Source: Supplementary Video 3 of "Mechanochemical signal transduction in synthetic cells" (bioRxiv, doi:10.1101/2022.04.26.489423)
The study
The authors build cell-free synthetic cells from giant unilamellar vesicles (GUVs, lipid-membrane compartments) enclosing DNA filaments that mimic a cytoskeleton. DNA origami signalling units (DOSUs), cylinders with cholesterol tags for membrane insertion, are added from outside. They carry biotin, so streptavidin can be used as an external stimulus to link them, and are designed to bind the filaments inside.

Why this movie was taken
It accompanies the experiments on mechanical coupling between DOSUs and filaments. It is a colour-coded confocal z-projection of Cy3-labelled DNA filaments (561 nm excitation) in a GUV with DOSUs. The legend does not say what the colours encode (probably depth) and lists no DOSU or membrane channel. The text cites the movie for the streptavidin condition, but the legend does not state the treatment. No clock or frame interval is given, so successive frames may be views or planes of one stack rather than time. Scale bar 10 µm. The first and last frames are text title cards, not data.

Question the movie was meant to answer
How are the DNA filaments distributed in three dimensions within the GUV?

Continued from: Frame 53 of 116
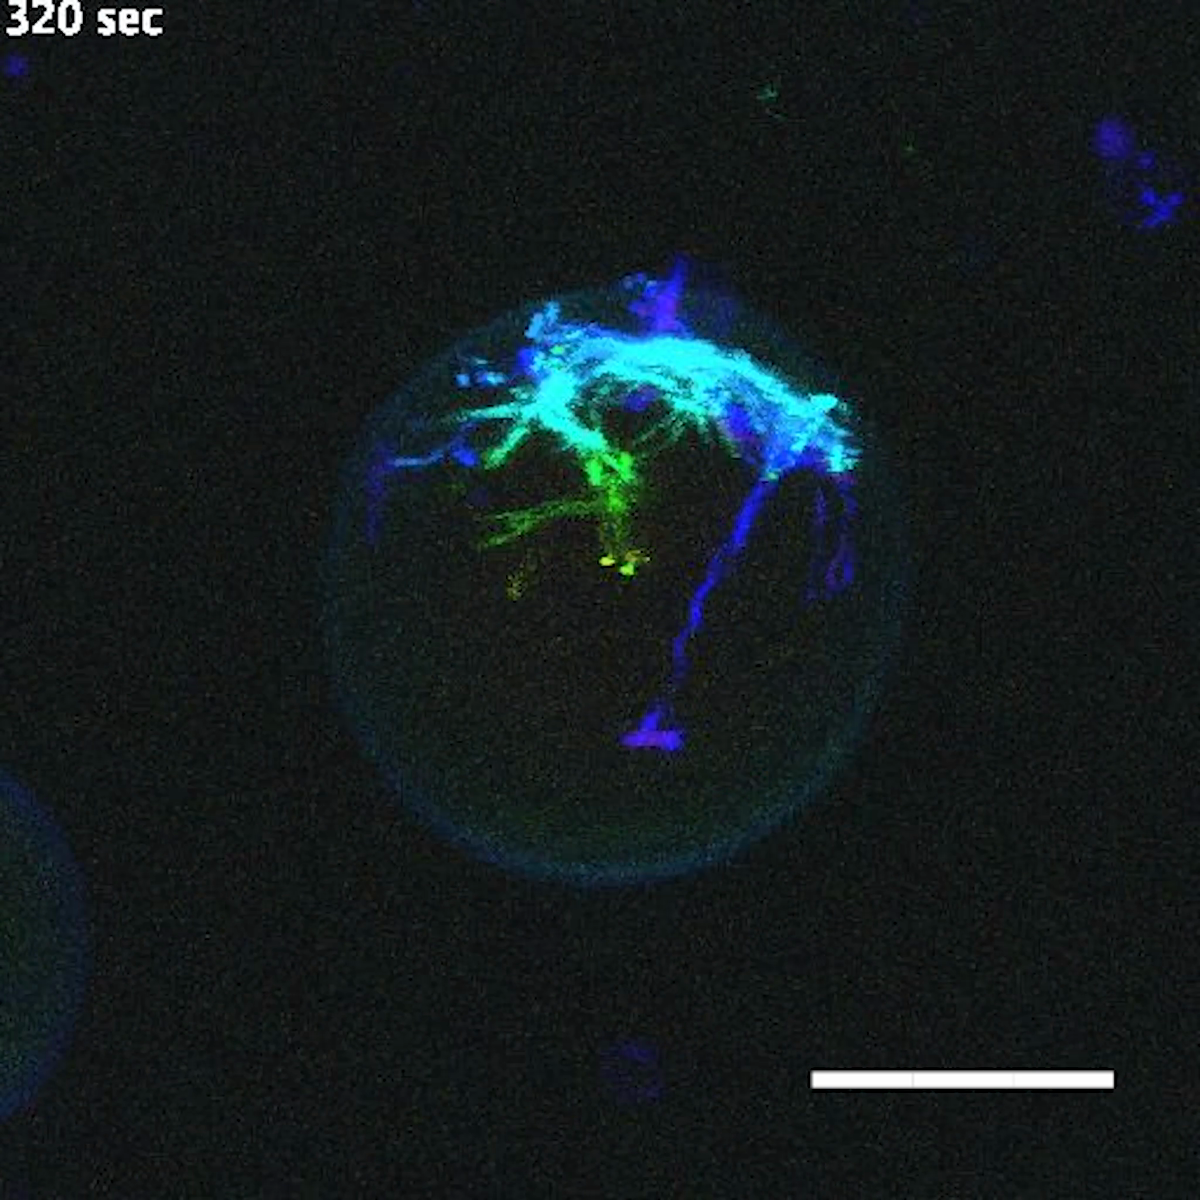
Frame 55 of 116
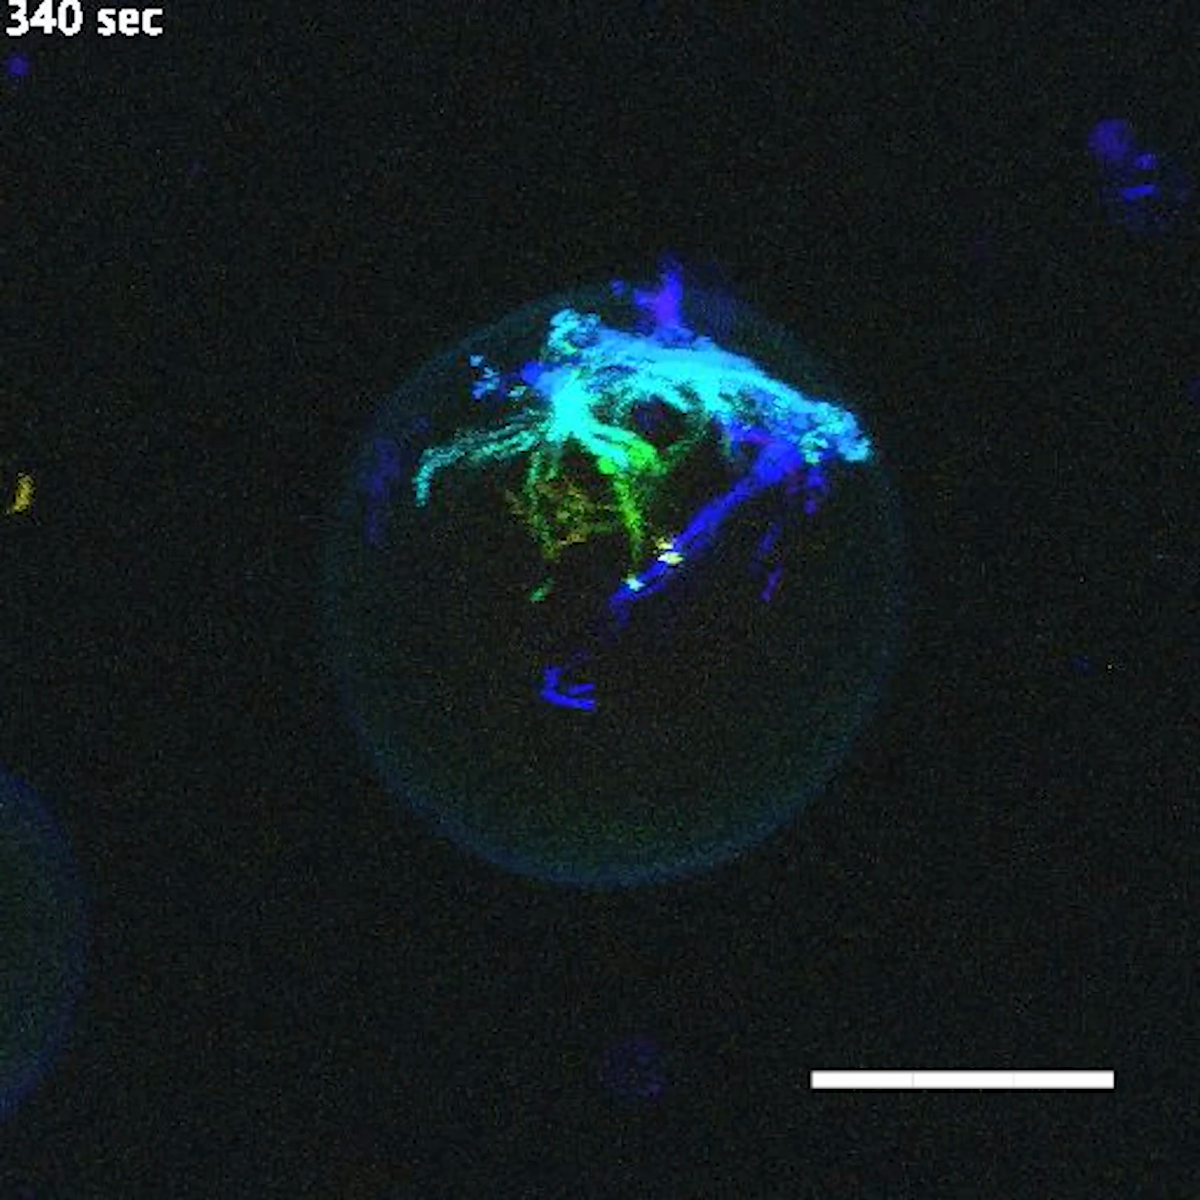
The cables pivot again on the mat, carrying their foot about 3 µm across the midline and beneath or above the tuft's branch. At the crossing, the branch's bright tip spots mix its depth code with the cables', as expected when separate levels are added together in projection, so the overlap does not show binding. The foot lies closer to the vesicle's centre, yet its depth code shifts slightly toward the mat's instead of becoming more extreme. This again fits a tip lifting off the wall into the lumen, and its broken hook suggests motion during scanning.

The tuft's node stays dense while its spokes become long parallel strands ending in a bend. A faint mesh appears beside its branch at a more extreme depth code, so some strands probably swung to another level. The loop near the membrane becomes short streaks farther inward. The mat holds its side, so the asymmetry persists without clear gathering.

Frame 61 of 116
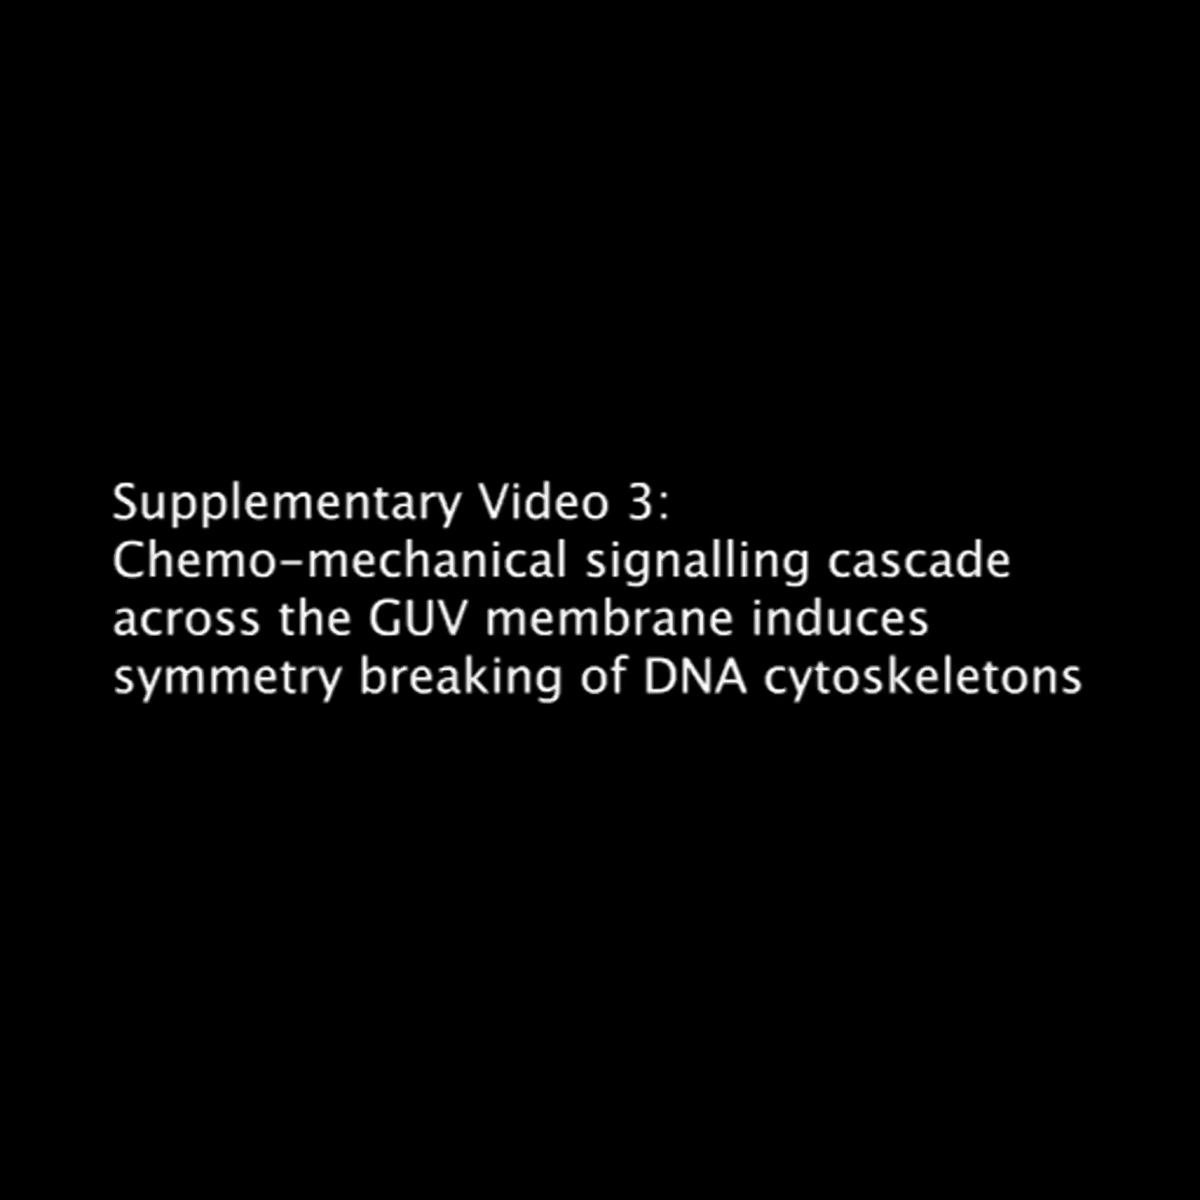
The vesicle's state cannot be read here because the title card has returned, so the disappearance of the filaments is an edit, not disassembly. If the recording now restarts, any views that follow would be repeats rather than later behaviour or an independent vesicle; their clock should settle this.

From 40 to 340 s, the filament network held a lasting asymmetry: a dense mat stayed on one side while its cables and branches swung, split and regrouped. The filament signal's centre of mass stayed roughly 0.6 of a radius from the vesicle's centre in projection, with no clear trend. Loosely joined bundles moving thermally explain that best, with the cables' tips probably lifting into the lumen at times. Linked signalling units could hold the mat, but bundling alone remains possible because neither the units nor streptavidin is visible.

The title says signalling "induces" symmetry breaking, yet these views show asymmetry maintained, not arising. The 40 s view is the first shown, and its clock implies that earlier time was left out, so the onset has not been seen.

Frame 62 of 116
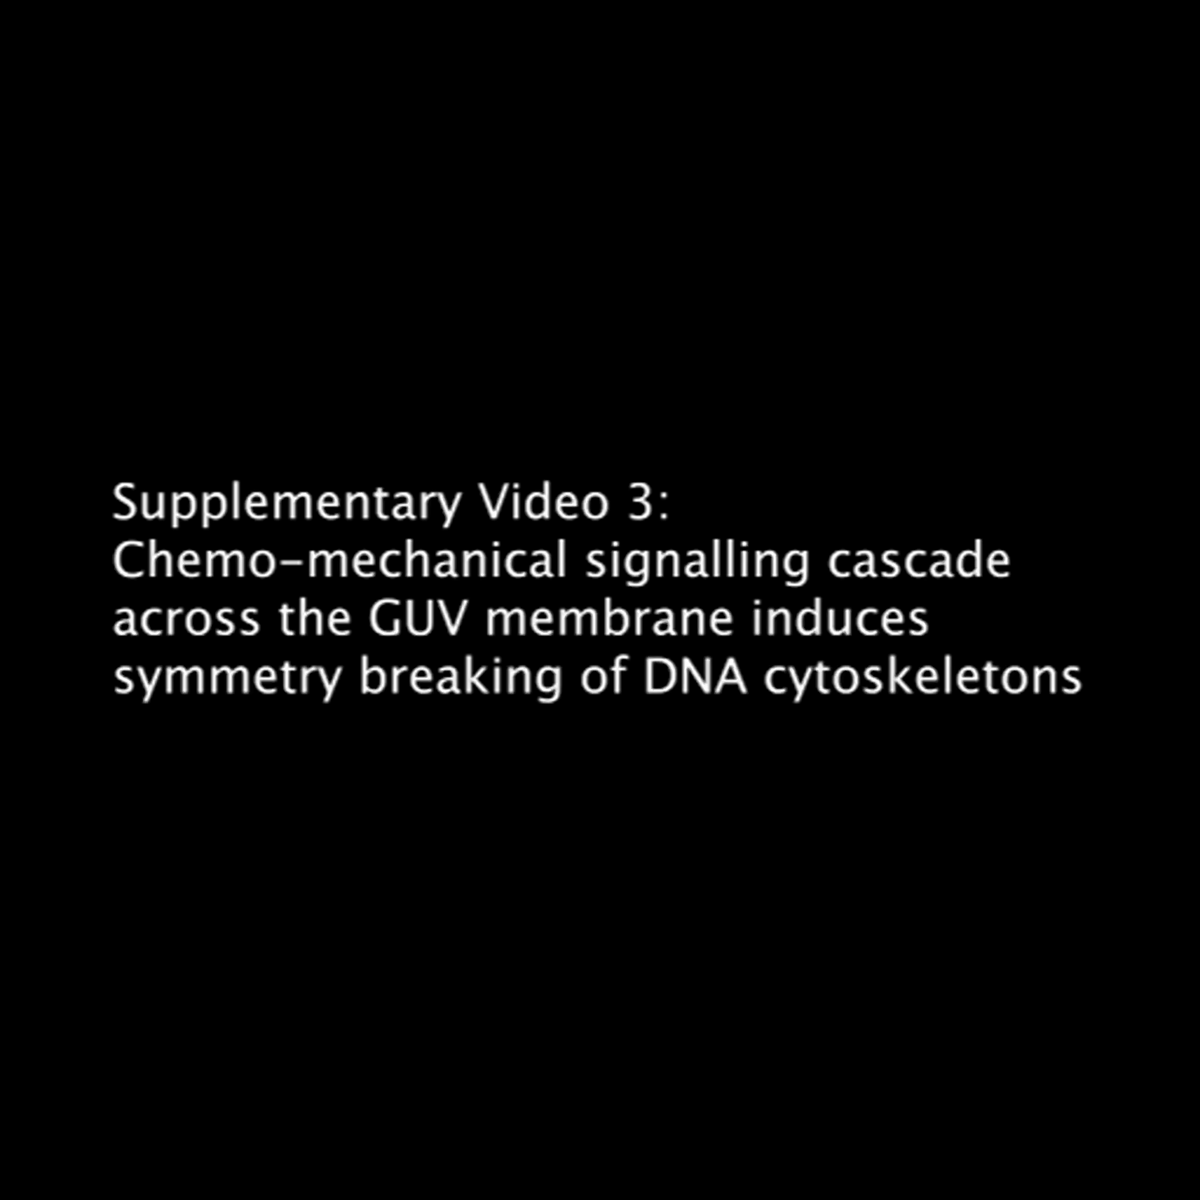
The vesicle remains out of view behind the same title card, so this interval shows nothing about how the DNA filaments moved or where they lay. The lopsided network seen up to 340 s is therefore still the latest evidence on their three-dimensional distribution, and the gap says nothing about its stability.

What remains open is whether the dense mat is held to one side by cross-linked signalling units or only by its own bundling and entanglement. A view from before the network became lopsided would help most: filaments spread evenly at first and then gathering would show the symmetry breaking itself, whereas a mat present from the start would leave its origin unsettled. Even visible gathering would need a comparison without streptavidin to tie it to the signalling units.

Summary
The synthetic cell encloses Cy3-labelled DNA filaments, which have probably gathered into bundles. By design, streptavidin can cross-link membrane-anchored signalling units that bind these filaments, but this movie shows neither. From 40 to 340 s, the only span shown, the network stays lopsided: a dense, arched mat keeps to one side, long cables and a branched tuft extend from it, and the far half holds about a tenth of the filament signal or less.

The mat's middle shifts by only about 1 µm while its free parts swing. The cables' foot travels about 7 µm inward by 160 s, returns by 180 s, crosses the midline at 280 s, swings back by 300 s and crosses again by 340 s. Bundles split and regroup repeatedly, and the tuft's node loosens at 280 s and is star-shaped again at 300 s. Loosely joined bundles moving thermally explain this best. The vesicle stays round, and the network shows no clear further gathering.

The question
The movie partly answers it. In projection, the distribution is clear: bundled filaments concentrate on one side, with mobile cables and branches (120, 200 and 300 s; frames 33, 41 and 51). The filament signal's centre of mass stays roughly 0.6 of a radius off-centre, close to the 0.63 ± 0.21 the authors report with streptavidin and far from 0.20 ± 0.10 without, though their method may differ. In depth, the mat shares the rim's code while the cables and tuft depart from it in opposite directions, so the network probably resembles an open cage around one side. The crossing at 280 s (frame 49) supports this. The vesicle's own faint signal changes code smoothly from rim to centre, as depth in a sphere should. Without a depth scale, heights and membrane contact cannot be measured. The title cards (frames 1 and 62) are not evidence, and the film's second half repeats the same 40–340 s. The asymmetry persists rather than arises, and cannot be tied to streptavidin or the signalling units from this movie alone.

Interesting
1. The mat's middle stays about 2 µm inside the vesicle outline although its depth code is close to the rim's, so most of it is probably not pressed against the wall. It may be held through a few contacts or strands. I have low to moderate confidence, because the mat is saturated; a calibrated stack with membrane and signalling-unit labels would decide.

2. The cables pivot on the mat and rejoin at a compact foot after splitting, suggesting hinge-like junctions with reversible sideways binding. The foot reaches the rim's depth code while about 3 µm inside the outline (300 s), so it probably swings through the lumen rather than only along the wall. I am moderately confident in the pivoting, less in the joined tips. Faster imaging would remove scanning distortions, and varying salt or crowding would test the binding.

3. A faint rim outlines the vesicle, although no membrane channel is listed. It is brighter at the mat's end and at the opposite end and dimmer on both flanks, so it does not mark where bundles are absent. Cy3-labelled DNA lying in an ordered way on the membrane and excited by polarised light could give this two-sided pattern; bleed-through of another dye could too. I have low confidence. Rotating the polarisation and imaging unlabelled-filament controls would test this.

